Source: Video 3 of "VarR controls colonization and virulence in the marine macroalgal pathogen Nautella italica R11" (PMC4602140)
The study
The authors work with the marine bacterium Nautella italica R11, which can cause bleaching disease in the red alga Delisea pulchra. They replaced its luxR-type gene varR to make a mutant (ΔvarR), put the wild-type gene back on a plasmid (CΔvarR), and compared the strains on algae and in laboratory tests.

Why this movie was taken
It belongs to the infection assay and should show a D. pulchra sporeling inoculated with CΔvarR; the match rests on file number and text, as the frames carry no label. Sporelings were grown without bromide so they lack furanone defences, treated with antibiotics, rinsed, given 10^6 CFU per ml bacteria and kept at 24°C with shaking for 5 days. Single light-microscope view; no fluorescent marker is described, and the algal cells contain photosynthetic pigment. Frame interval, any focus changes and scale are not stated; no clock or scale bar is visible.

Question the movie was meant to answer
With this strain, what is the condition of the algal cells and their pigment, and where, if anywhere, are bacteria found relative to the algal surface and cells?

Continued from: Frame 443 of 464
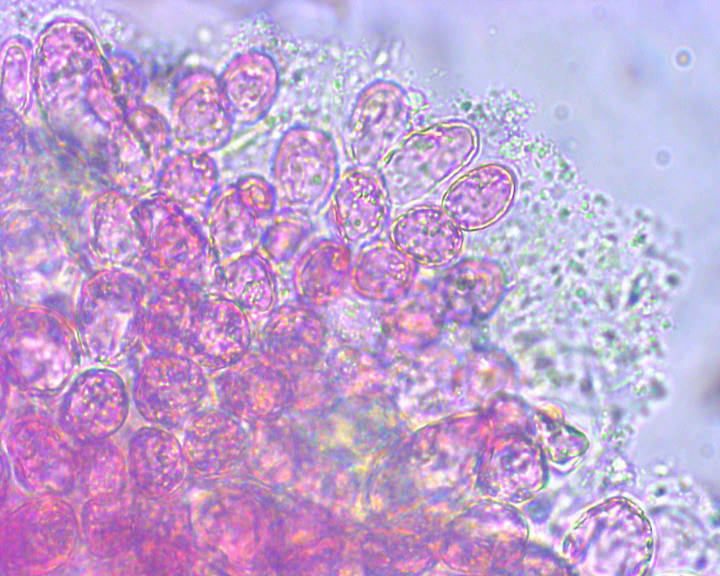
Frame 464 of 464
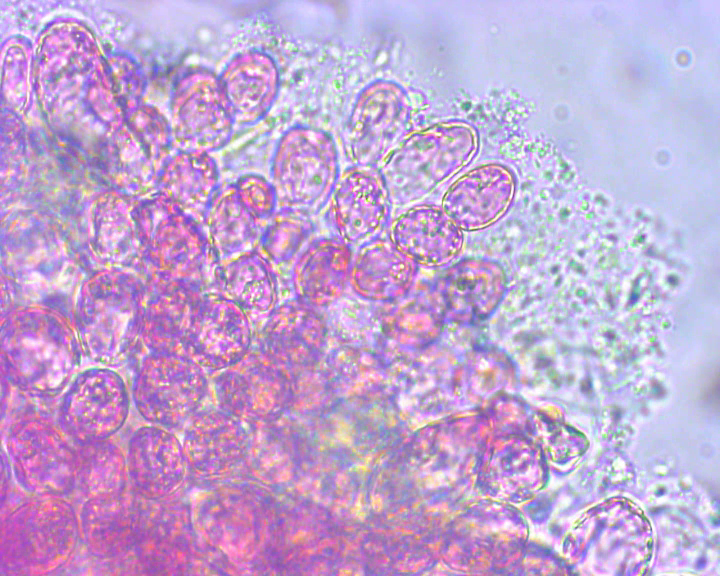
The bodies in the round, pigmented cell are still rearranging inside its fixed wall, without net drift, while the pale pocket in the cell above keeps its outline. Starch is a weak explanation for them: floridean starch is made in the cytoplasm (PMC8703398), so freely jostling grains would imply loosened cytoplasm. Confined bacteria therefore look the more likely reading, alongside injured cytoplasm or harmless vacuolar inclusions, though no body follows a swimming path.

Nothing else changes by the end of the movie. Most algal cells keep walls and pigment, with patchy pallor and hazy areas that may be bleached. The presumed bacteria form a dense, anchored cover that reaches between the outer cells, as a biofilm would. If the strain is CΔvarR, a heavy cover with moving bodies inside walled cells fits restored colonisation and invasion, but attributing that to VarR needs the ΔvarR and wild-type comparisons. Entry into cells is probable and not proven; labelled bacteria or sections through the tissue could settle it.

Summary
This movie shows a standing infection in which small bodies move inside host cells throughout. After the reported five-day incubation, the algal cells, presumably of a sporeling grown without furanone defences, border a dense cover of particles, probably CΔvarR held in a polysaccharide matrix. The frame interval is unknown, so times are frame numbers.

From frame 1 to 464, most cells keep their walls and pigment. None visibly bursts or bleaches. Pale cells and hazy zones persist as patches with a steady tint, so any pigment loss there came earlier. The outer particles stay lodged against and between the marginal cells, as a biofilm would, apart from two short rods that pivot in place at the fringe.

Bright bodies jostle inside many walled, pigmented cells from the first frames to the last, with image fluctuation about four times that of the outer cover in the most active cells. Their motion is random and confined, while neighbouring cells in similar focus stay still, so compression noise or drift cannot explain it. They are probably bacteria inside algal cells, though inclusions in fluid or injured cell contents are not excluded.

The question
The movie answers it largely. Most algal cells remain pigmented and walled, with patchy pallor and hazy areas that may be bleached (frames 1, 114 and 464). Presumed bacteria cover the margin densely and reach between the outermost cells throughout. The pale patch with anchored paired bodies (frame 136) and the fixed refractile body between pigmented cells (frame 180) suggest deeper entry between cells. The moving bodies inside cells (frames 1 to 464) match the criterion used for invasion in earlier work, bacteria moving within the confines of the algal cell, and entry there left walls visibly intact (PMC3230580). No label proves their identity.

Two companion movies of the paper help, although their strains are also unlabelled. In one, presumably wild type, bodies also move inside cells. In the other, presumably ΔvarR, the cover is thinner and no part of the tissue shows comparable motion, whereas more than a third of the tissue here does. If those assignments hold, restoring varR restores colonisation and invasion; single fields cannot establish that.

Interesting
Moving bodies occur in cells that keep their pigment, while a paler neighbour holds a fixed inclusion (frame 315). Entry might therefore precede bleaching, or pallor may simply reflect a large vacuole. Confidence that they move is high, and that they are bacteria moderate. Fluorescently tagged bacteria, iodine staining for floridean starch, a viability dye and high-speed tracking would help, with uninfected sporelings as controls.

The outer particles stay fixed while equally fine bodies inside cells move (frame 294). This suggests that matrix immobilises the cover and that bacteria become freer once inside. Confidence is moderate. Lectin staining, enzymatic matrix digestion and particle tracking could test it.

Many outer cells are rounded and separated, with particles between them (frame 1). Bacterial enzymes might be loosening the algal matrix, but normal sporeling form or pressing could do the same. Confidence is low. Uninoculated and ΔvarR sporelings mounted identically, wall-polysaccharide staining and enzyme assays on the strains could distinguish these.

